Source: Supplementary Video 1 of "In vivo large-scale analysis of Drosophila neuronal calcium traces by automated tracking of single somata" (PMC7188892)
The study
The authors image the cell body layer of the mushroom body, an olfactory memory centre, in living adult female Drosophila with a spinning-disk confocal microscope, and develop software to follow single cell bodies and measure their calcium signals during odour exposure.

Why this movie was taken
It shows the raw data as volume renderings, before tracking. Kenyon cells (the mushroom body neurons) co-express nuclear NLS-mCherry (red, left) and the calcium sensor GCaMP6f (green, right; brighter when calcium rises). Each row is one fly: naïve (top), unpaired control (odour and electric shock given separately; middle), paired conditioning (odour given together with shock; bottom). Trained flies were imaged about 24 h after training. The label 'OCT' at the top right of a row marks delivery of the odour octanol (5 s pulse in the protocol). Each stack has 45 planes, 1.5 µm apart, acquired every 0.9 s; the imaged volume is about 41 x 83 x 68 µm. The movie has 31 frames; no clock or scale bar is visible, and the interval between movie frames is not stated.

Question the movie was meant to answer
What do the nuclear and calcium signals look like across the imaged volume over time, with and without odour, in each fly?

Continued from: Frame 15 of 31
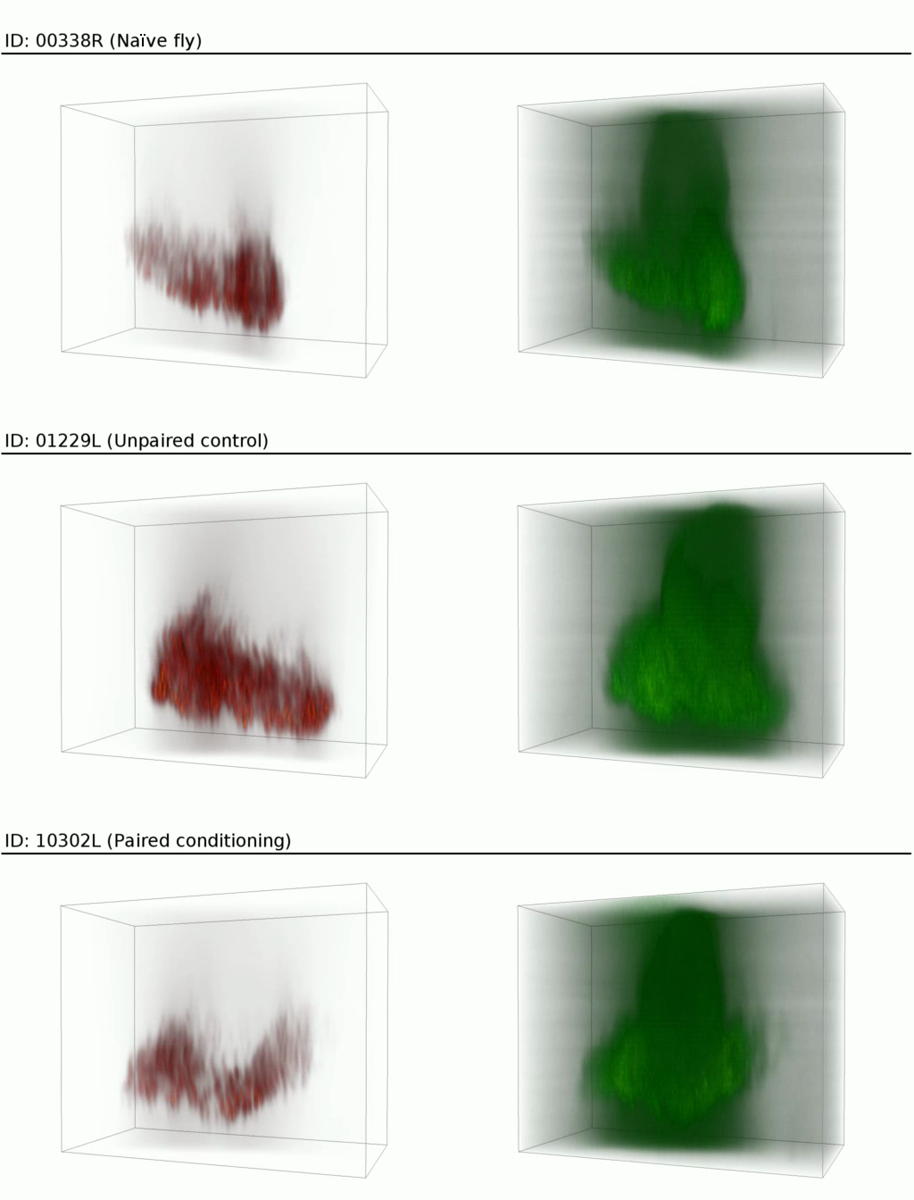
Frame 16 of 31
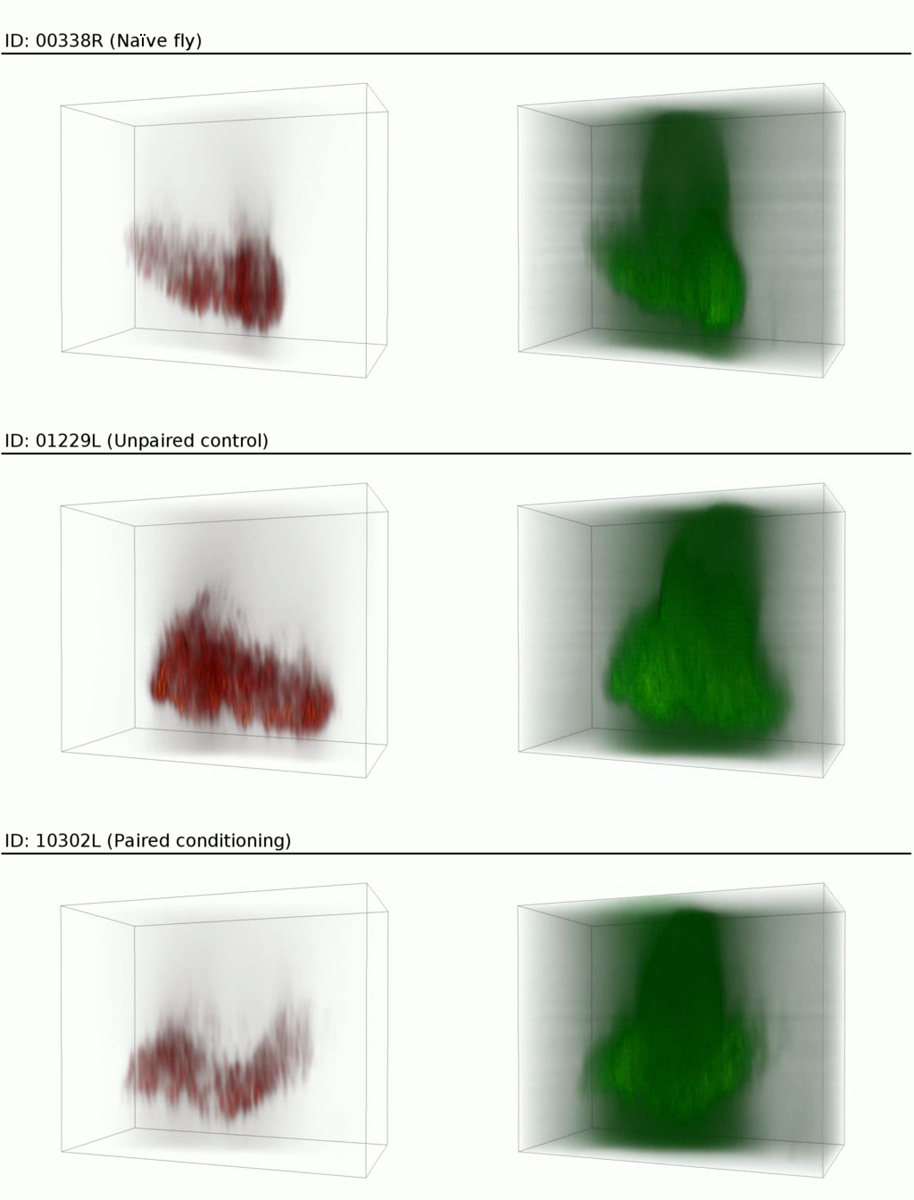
The Kenyon cells remain at baseline in all three flies. No OCT label is on, and GCaMP6f shows no rise in the somata or the calyx-side column beyond the usual flicker. The somata of the naïve and unpaired flies look marginally different in places, but the change is too small and diffuse to indicate firing.

In the unpaired fly, the NLS-mCherry wisp at the calyx-facing edge reaches out again, with faint streaks beyond the nuclear peak, while the rest of the sheet stays almost in place. This is the region that moved and retracted earlier, so the movement recurs rather than having died away. In the paired fly, the curved nuclear sheet keeps its overall shape but shifts slightly along the imaging axis, so its edge streaks change. That is probably brain motion too, since a change in calcium would not alter mCherry. The GCaMP6f patches in this fly do not brighten with it, so nothing here suggests spontaneous activity left by training, though sparse single-cell events could be missed.

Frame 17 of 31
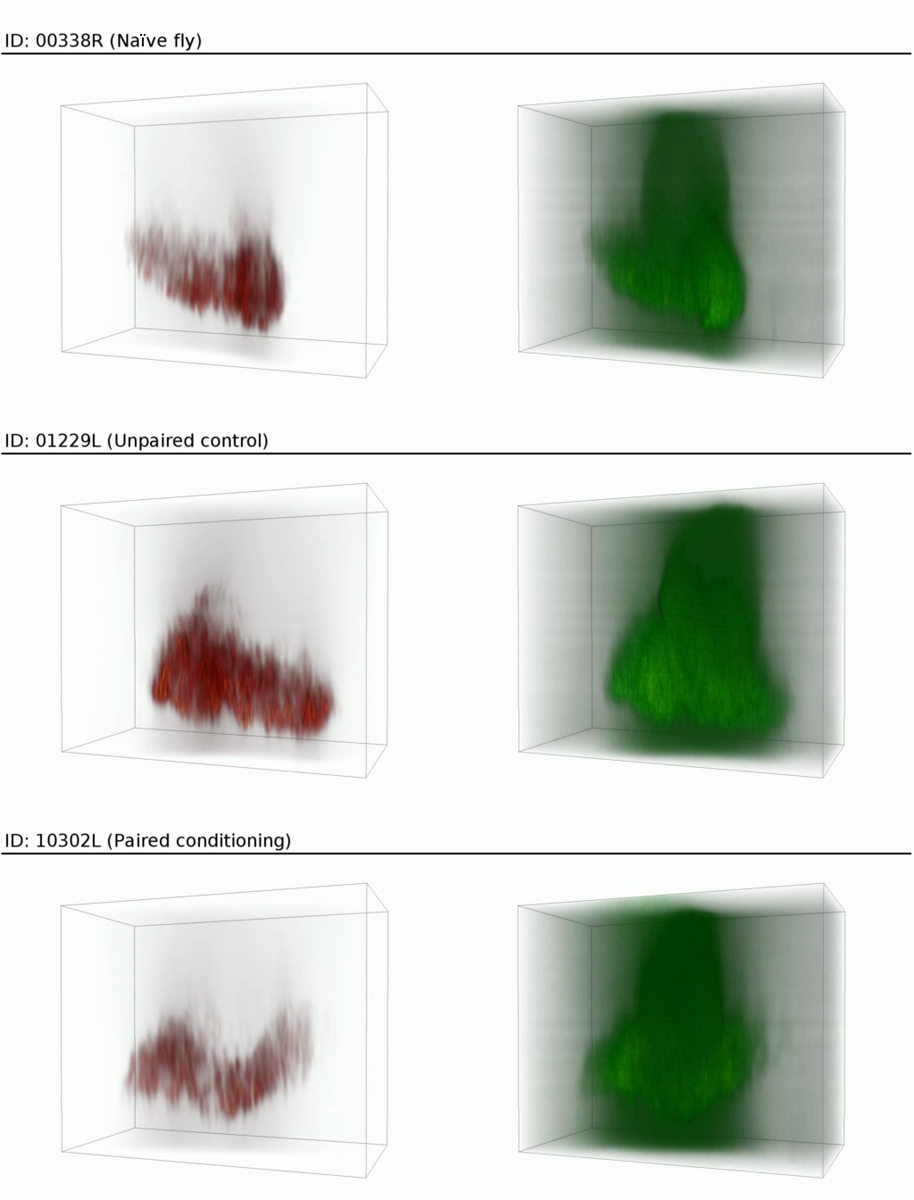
The Kenyon cells did not visibly change state over this step. No OCT label is on in any row, and GCaMP6f in the somata and the calyx-side column stays within its usual flicker in all three flies. The marginal differences noted in the naïve and unpaired somata have not grown, which supports treating them as fluctuation rather than the start of a response.

The NLS-mCherry nuclei also keep their arrangement over most of each sheet. The unpaired fly's wisp at the calyx-facing edge stays extended, with fine streaks beyond the peak, and the paired fly's curved sheet shows small changes in its streaks while its GCaMP6f patches stay about as bright. Such changes probably reflect slight brain motion or noise, with no matching sign of firing. With more than half the movie now past, the cell-body layer still shows no population-wide spontaneous activity, though brief transients in single somata could go unseen in this rendering.

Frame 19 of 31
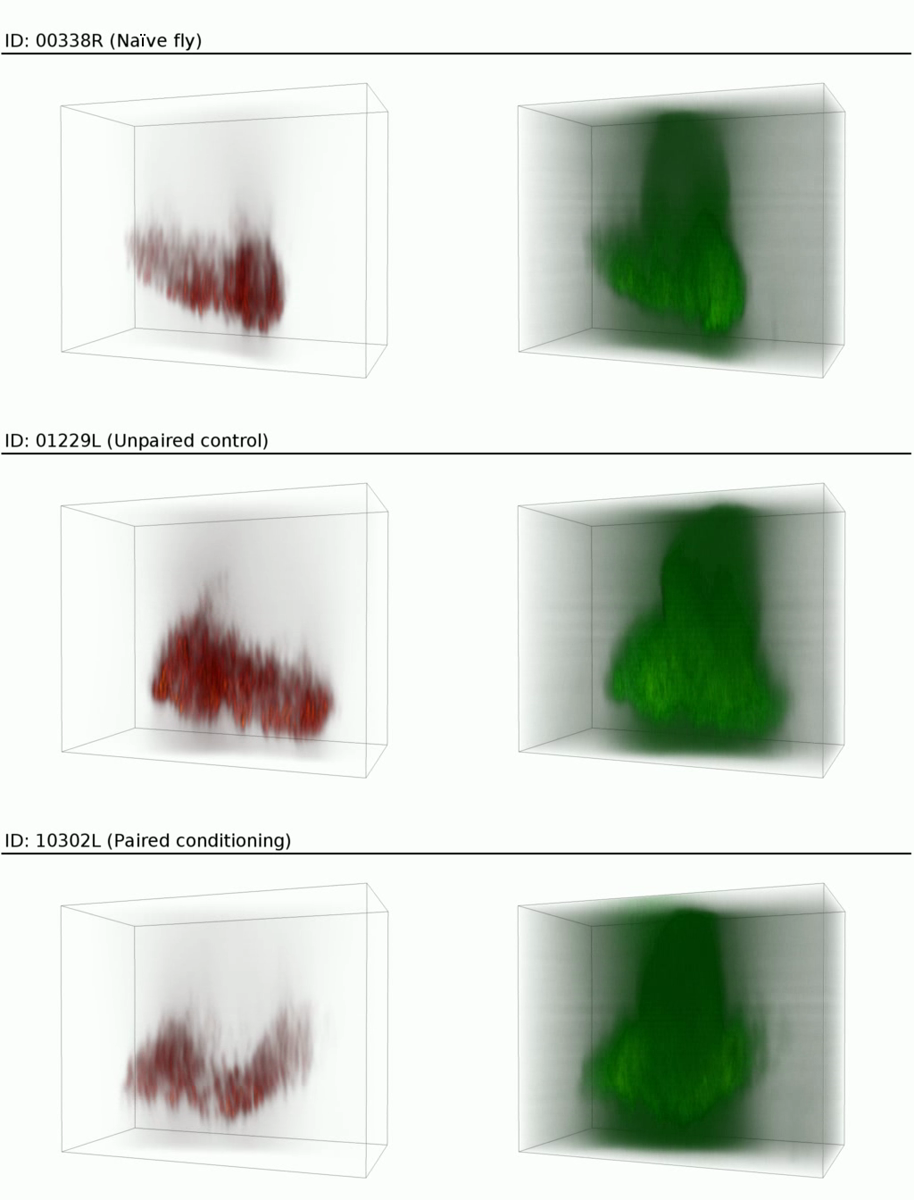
The Kenyon cells are still at baseline in all three flies. No OCT label is on, and GCaMP6f shows no rise in the somata or the calyx-side column beyond its usual flicker.

The unpaired fly's tissue distorts slightly again. The NLS-mCherry wisp at the calyx-facing edge retracts to a narrower peak, and the flank of the GCaMP6f column above it changes outline, while the rest of the nuclear sheet stays in place. This is at least the second time the same region has reached out and drawn back, so it is probably more compliant, or caught at a different phase of a pumping movement during each stack.

In the paired fly, the nuclei look slightly rearranged at the sheet's lowest part, and the GCaMP6f patches shift subtly without clearly brightening, so slight motion or noise explains this better than firing.

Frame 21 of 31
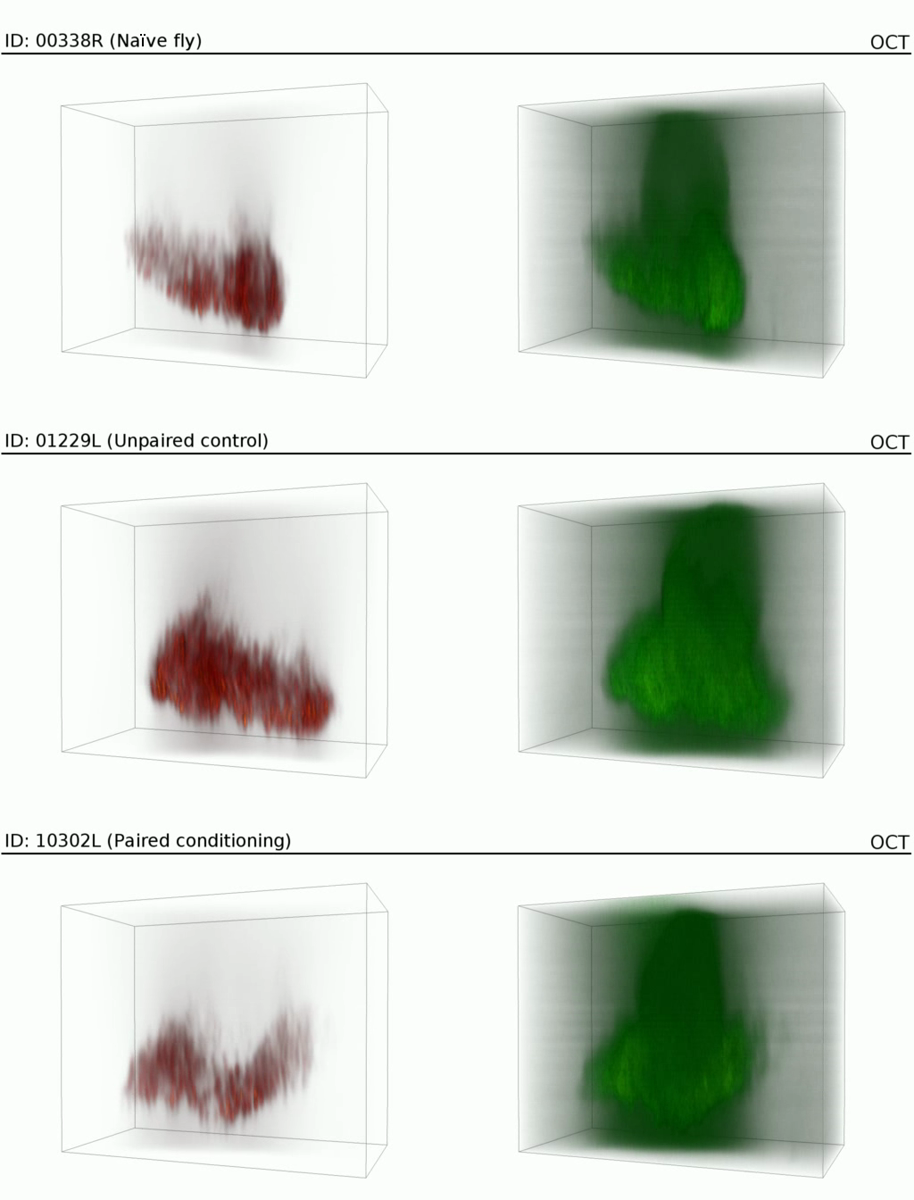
Octanol delivery now begins in all three flies, as the OCT label shows, but the Kenyon cells have not yet clearly responded. GCaMP6f shows no obvious surge through the cell-body layer or calyx-side column. The unpaired fly's brightest somata look slightly stronger, but its NLS-mCherry sheet edge and nuclear peak also shift a little, so motion could explain this. The naïve and paired flies stay close to baseline.

This does not mean the odour failed to reach the circuit. The signal must pass through receptor and projection neurons before enough inputs coincide on a Kenyon cell. In other work, that relay takes well under a second and GCaMP6f follows quickly, so a missing rise more probably reflects delay in odour reaching the antennae, or planes scanned before the response began. Sparse coding, enforced partly by APL inhibition, could also hide a few responding somata among many silent ones. No training difference can be read here.

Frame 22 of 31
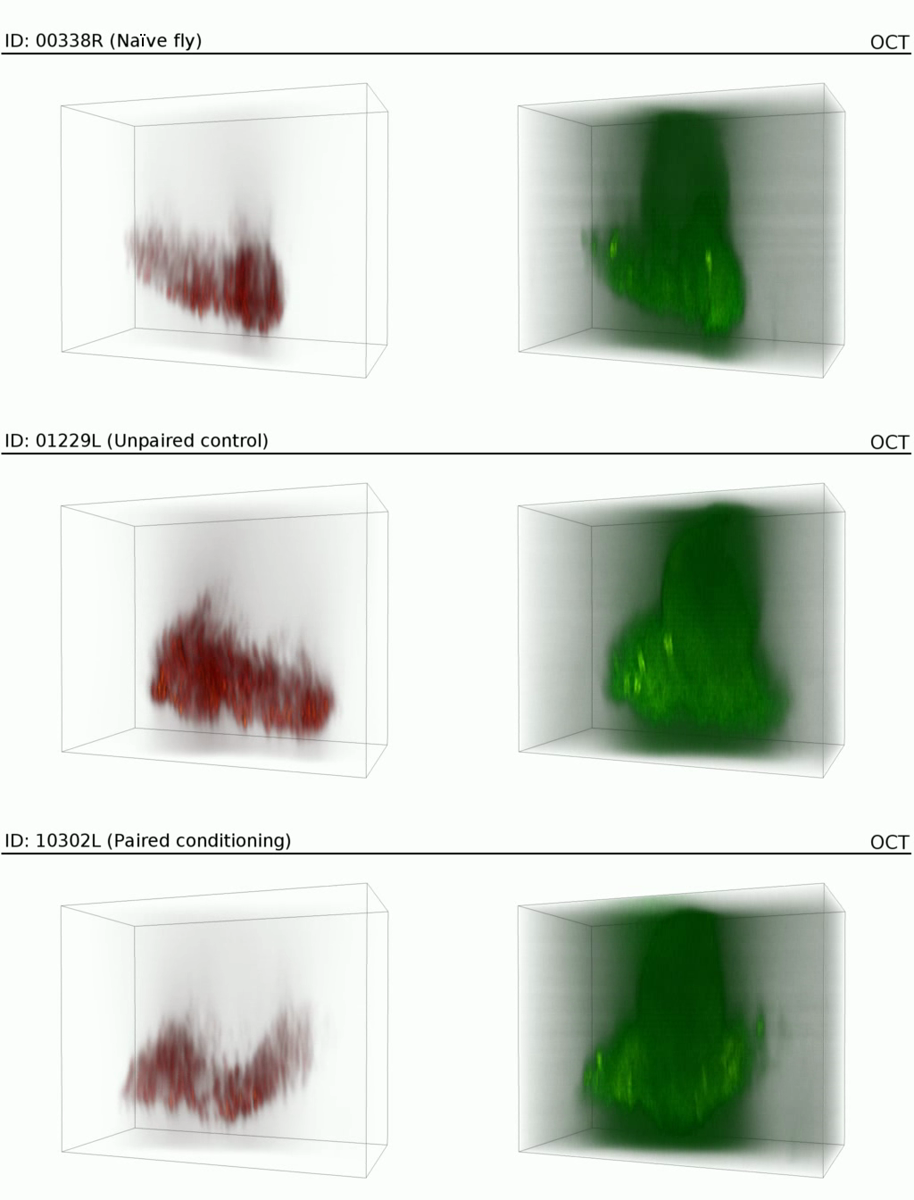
The Kenyon cells now respond to octanol in all three flies, at two levels at once. Within one frame step, scattered somata light up with GCaMP6f as sharp spots among neighbours that stay near baseline: a few in the naïve fly, a cluster on one flank of the unpaired fly's cell-body layer, and several on both flanks in the paired fly, including an isolated one at its outer edge. The calyx-side column also brightens along its length, clearly in the naïve and paired flies and only slightly in the unpaired fly, where motion makes it less certain. The NLS-mCherry nuclei barely move, so calcium entry explains this better than displacement.

The column, if it is calyx, probably reports calcium in the dendrites, where projection neurons excite many Kenyon cells below threshold, though blur from nearby cells may add to it. Only cells with enough coincident input would spike and light their somata; the others lack that input or are held down by APL inhibition, which in other work acts on the dendrites in the calyx as well (PMC8741211). Broad dendritic drive with few active somata is what sparse coding predicts. The response's arrival one step after the label supports a delay in odour delivery or scanning. Different patterns between single flies cannot be assigned to training.

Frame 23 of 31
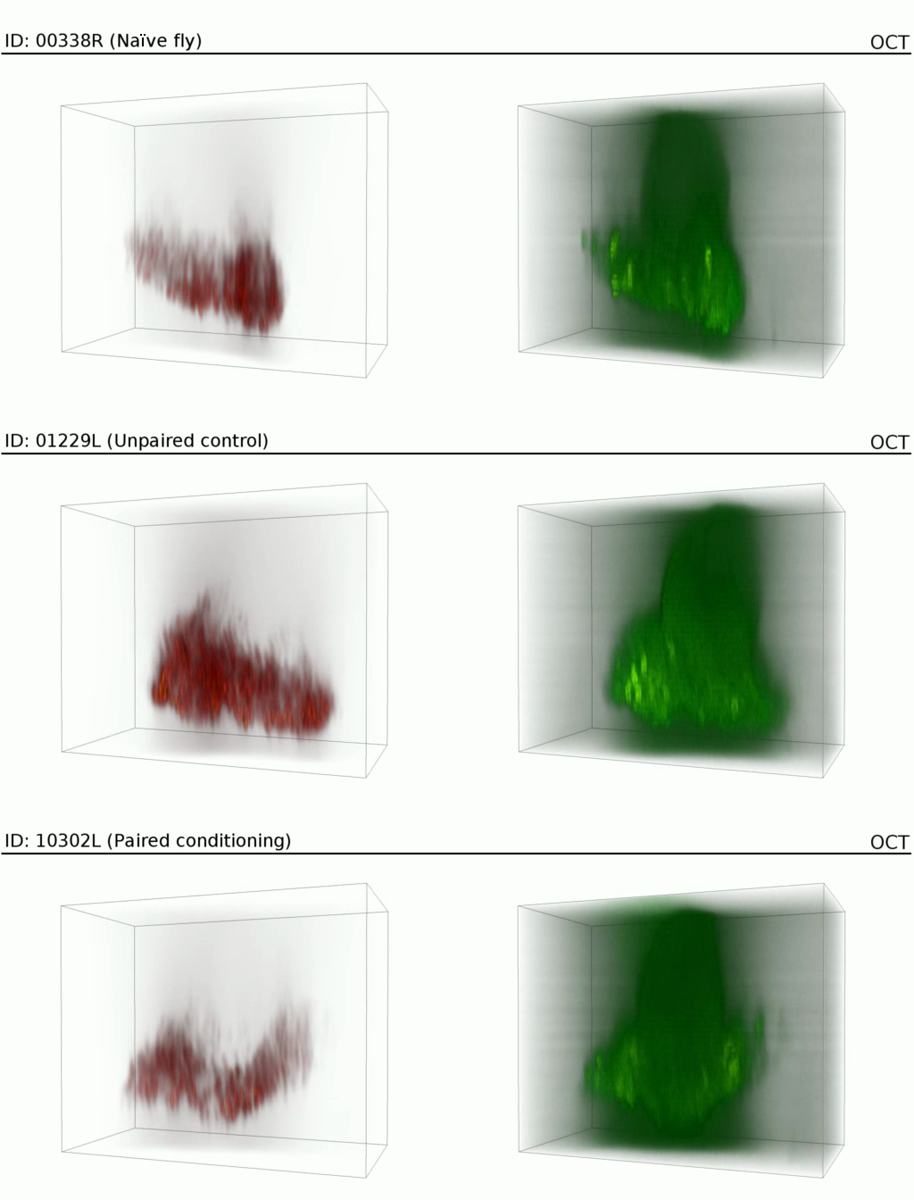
The octanol response is still developing in the somata, while the calyx-side input signal is already falling. In the naïve and paired flies the column's GCaMP6f has dropped from its peak one step earlier but stays raised; the unpaired fly's slight brightening has largely gone.

Individual Kenyon cells follow different time courses. In the naïve fly, GCaMP6f recruits more somata: spots on the thin flank multiply, with a new group lower down, and others appear in the densest part of the layer. In the unpaired fly, the soma beside the column fades while the flank cluster strengthens and a few weaker spots appear on the opposite side. In the paired fly, the outer spots on the first flank lose most of their brightness, while somata on the other flank strengthen. The NLS-mCherry nuclei hardly move, so calcium remains the better explanation.

Cells that fade while odour is still labelled probably fired mainly at onset, then lost drive through projection-neuron adaptation or APL inhibition, which the falling column signal also fits. Later cells may receive slower or weaker input, although calcium can also keep accumulating in a soma during repeated spiking. Most somata stay near baseline, so the response remains sparse.

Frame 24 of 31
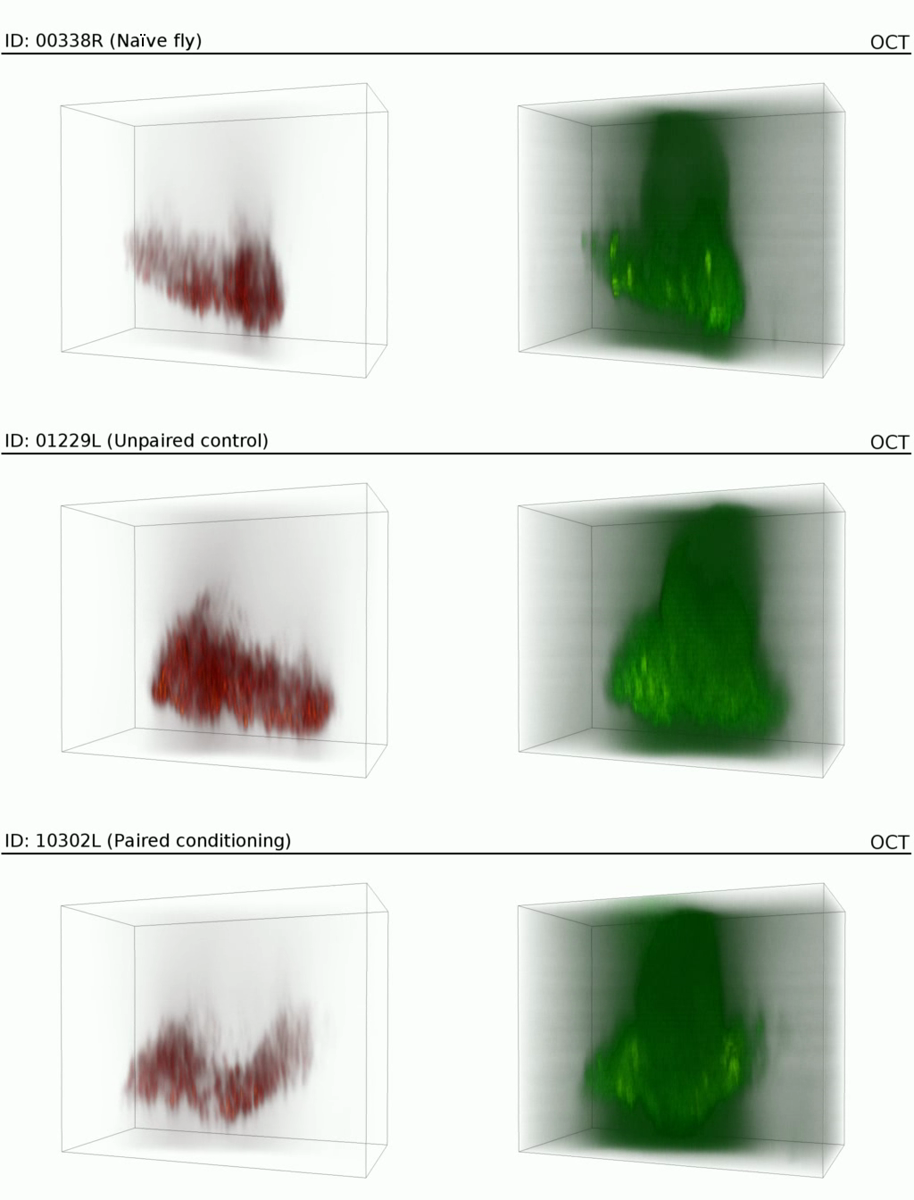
The Kenyon cells now diverge in how long they hold the octanol response. In the unpaired fly, the flank cluster loses much of its GCaMP6f brightness within one step, and the weak spots on the opposite flank fade too, although the odour is still labelled. In the naïve fly, the active somata on the thin flank and in the densest part of the layer mostly stay bright. In the paired fly, somata on the flank nearest the outlying cell strengthen further, while the outlying cell itself loses about half of its rise and the first flank stays dull. The NLS-mCherry nuclei barely change, so displacement does not readily explain the unpaired fly's dimming, although its column outline shifts a little.

The calyx-side column keeps fading in the naïve fly and stays only modestly raised in the paired fly. Drive onto the dendrites is therefore probably declining even where somata remain bright. The fading cells have probably slowed or stopped firing, as projection-neuron drive adapts or APL inhibition builds, letting pumps and exchangers clear calcium faster than it enters. Persistent cells may still be spiking, or clearing calcium more slowly. The unpaired cluster's earlier strengthening was a brief peak, not a plateau. One fly per condition cannot tie this difference to training.

